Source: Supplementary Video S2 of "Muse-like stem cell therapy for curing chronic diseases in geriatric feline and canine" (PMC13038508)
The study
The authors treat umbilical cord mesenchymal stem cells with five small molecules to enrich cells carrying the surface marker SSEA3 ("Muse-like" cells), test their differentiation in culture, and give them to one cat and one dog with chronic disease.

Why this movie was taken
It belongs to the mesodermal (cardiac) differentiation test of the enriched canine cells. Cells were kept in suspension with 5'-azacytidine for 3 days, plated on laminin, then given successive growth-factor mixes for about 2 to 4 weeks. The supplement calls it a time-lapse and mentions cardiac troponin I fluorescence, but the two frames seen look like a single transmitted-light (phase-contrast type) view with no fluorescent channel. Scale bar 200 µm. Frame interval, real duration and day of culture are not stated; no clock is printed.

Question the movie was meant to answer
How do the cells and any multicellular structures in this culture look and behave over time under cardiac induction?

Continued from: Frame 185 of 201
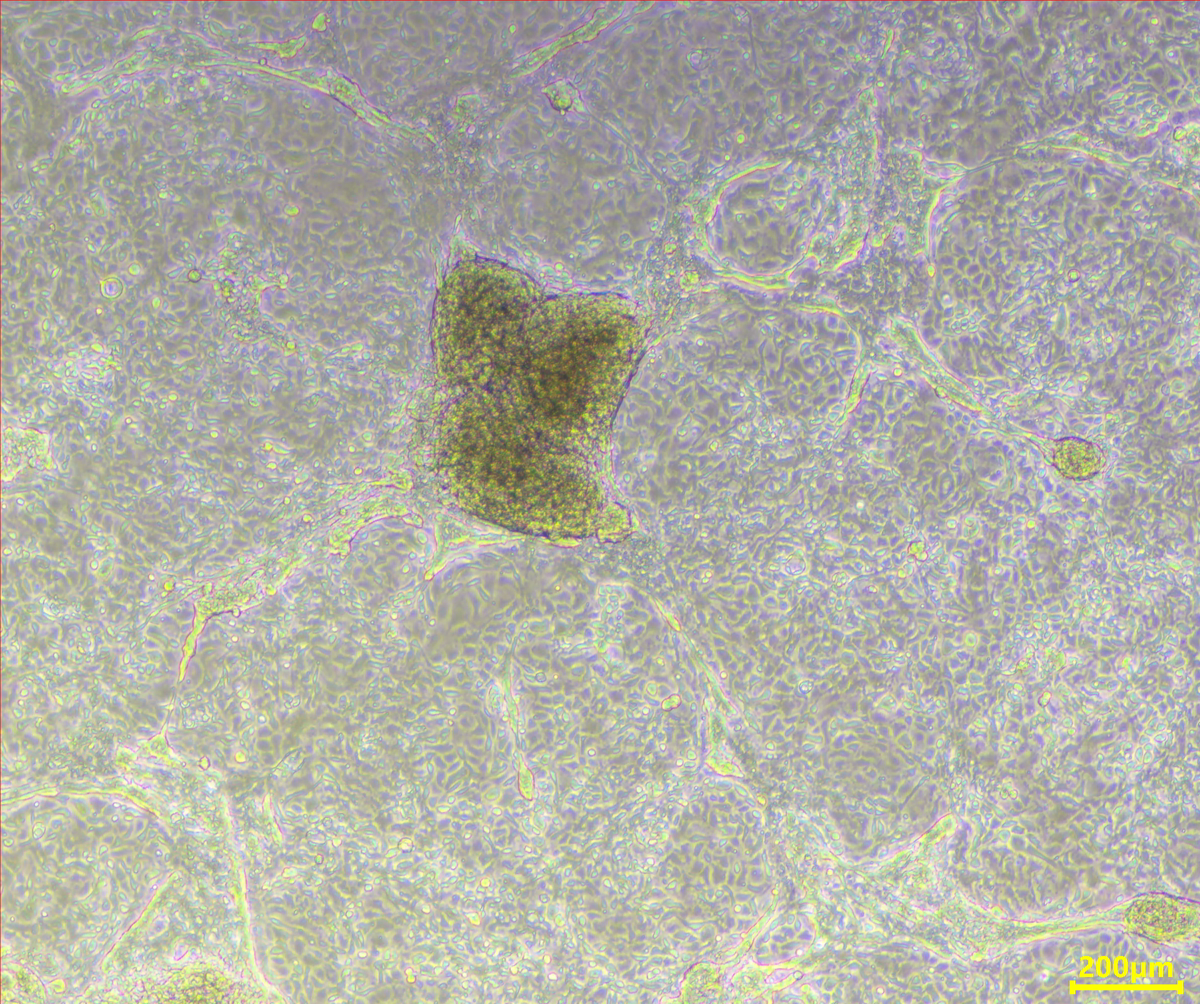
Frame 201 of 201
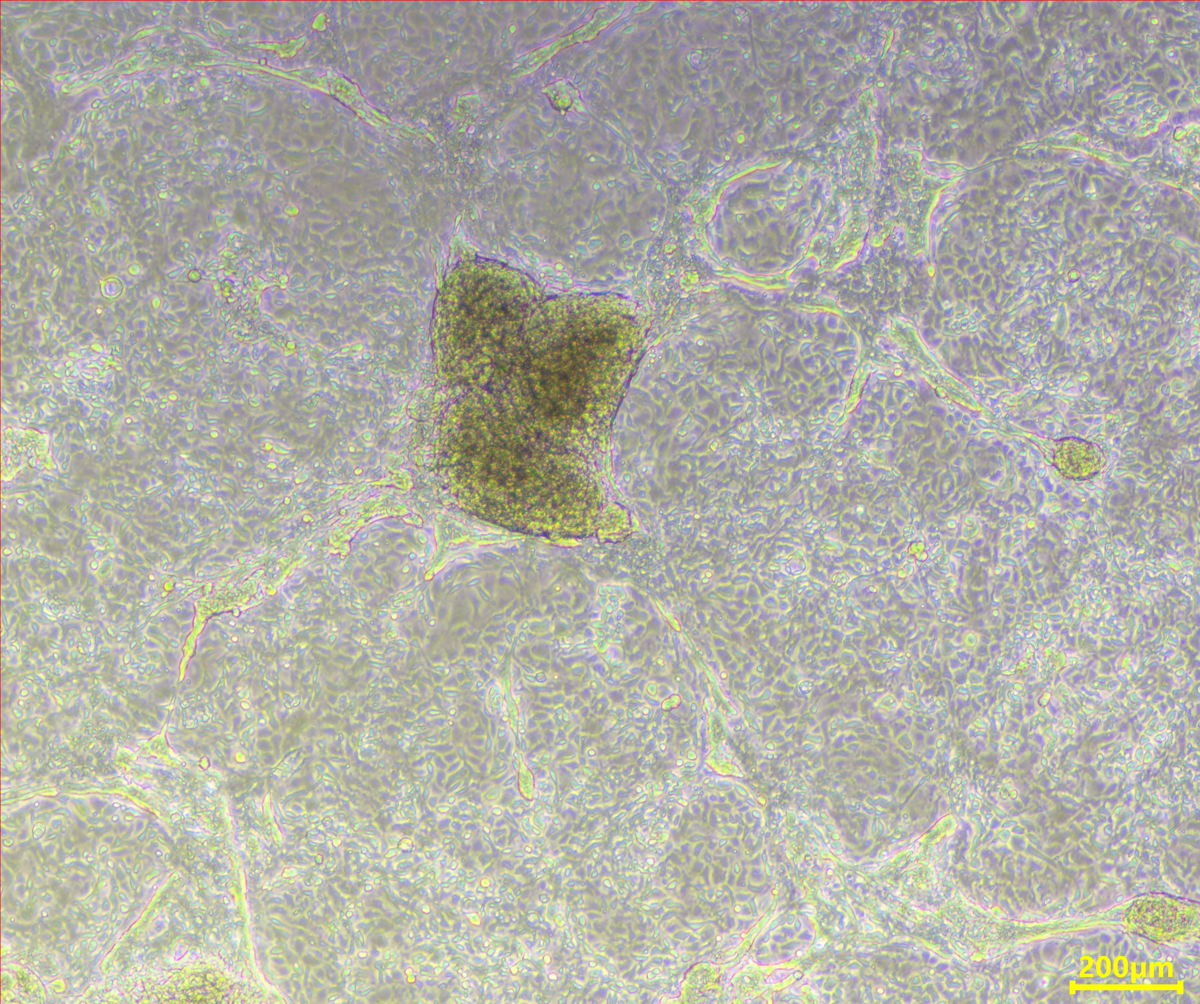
The large aggregate ends the movie at rest, its lobes, notch and anchored corners unchanged in every frame. About 68 frames have passed since its second beat began, still short of the roughly 100-frame gap between beats, so this silence is expected under slow firing and cannot tell a steady rhythm from an irregular one. The cut-off aggregate that led both beats is silent too, and the spindle-shaped aggregate is resting after its third twitch.

Working contractile machinery is therefore shown in several places: the large mass, these two other aggregates and probably a few small cord nodes. The sheet and the small aggregate at the end of the cord beyond the ring never visibly shortened. Contraction thus favours thickened, packed cells but does not need the largest mass; dense packing may help muscle maturation and coupling, or muscle-forming cells may gather there.

Fast, reversible and repeated beats in separate clusters support a muscle-like fate for some of these cells. Cardiac identity would still need organised troponin I, calcium transients or action potentials, and beat rate needs the true frame interval.

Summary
The culture combines a confluent sheet of probably canine stromal-derived cells with thicker cords and aggregates, likely gathered by adhesion and actomyosin tension. Several clusters contract. The largest aggregate, roughly 370 by 500 µm and several-lobed, shortens at frames 32-34, stays short to about 37 and relaxes mostly by 42; it repeats this at 131-142. Most of its margins move by 3-5 µm, and the cords at its corners are tugged 1-2.5 µm. An aggregate cut off by the field's edge contracts about five frames earlier in the first beat (from 27) and about four in the second (from 128). A spindle-shaped aggregate beside the scale bar twitches three times, from about frames 27, 101 and 165. A few small cord nodes twitch with the large mass. No real times are available.

Fast shortening and slower recovery fit muscle: calcium would start cross-bridge cycling, and calcium removal with elastic recoil would restore the shape. The sheet and some small aggregates show neither contraction nor rearrangement, so the movie probably spans seconds to minutes.

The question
The movie answers partly. Under cardiac induction, the cells form a stable sheet with cords and aggregates, and several aggregates beat repeatedly. Frames 27-45 and 128-143 show the two cycles of the large mass and its leader; frames 101-106 and 165-170 show the spindle beating alone; frames 1, 63, 88 and 201 show rest.

The large mass has one interval of about 100 frames, so its rhythm is untested; the spindle's intervals, about 74 and 64 frames, are uneven. Without a frame interval there is no beat rate. Cardiac identity is not shown: skeletal or smooth muscle-like cells remain possible without troponin I staining or electrical recordings. Migration, condensation and differentiation over days were not tested.

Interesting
First, the cut-off aggregate leads the large mass in both beats, about 1 mm away along the cords. It may pace the mass through gap junctions. The order is sure, the coupling a guess from two beats with unequal delays; the companion movie, presumably feline, also shows two aggregates contracting a few frames apart. Voltage or calcium imaging, then cutting the cord, would test it.

Second, the spindle keeps its own faster rhythm. The cord between it and the large mass twitches soon after its first two beats, yet its later two beats bring no response from the large mass. Thin cords may carry too little current to excite a big quiescent mass, a source-sink mismatch known from engineered heart tissue (PMC6864514). The independence is fairly sure, the mechanism speculative. Connexin 43 staining, pacing one aggregate and gap-junction blockers would test it.

Third, visible contraction sits in thickened clusters, not in the sheet. Packing may favour maturation, or muscle-forming cells may cluster there. Twitches well under a micrometre could still be missed in the sheet. Troponin I staining across cluster sizes, with calcium imaging, would separate these.

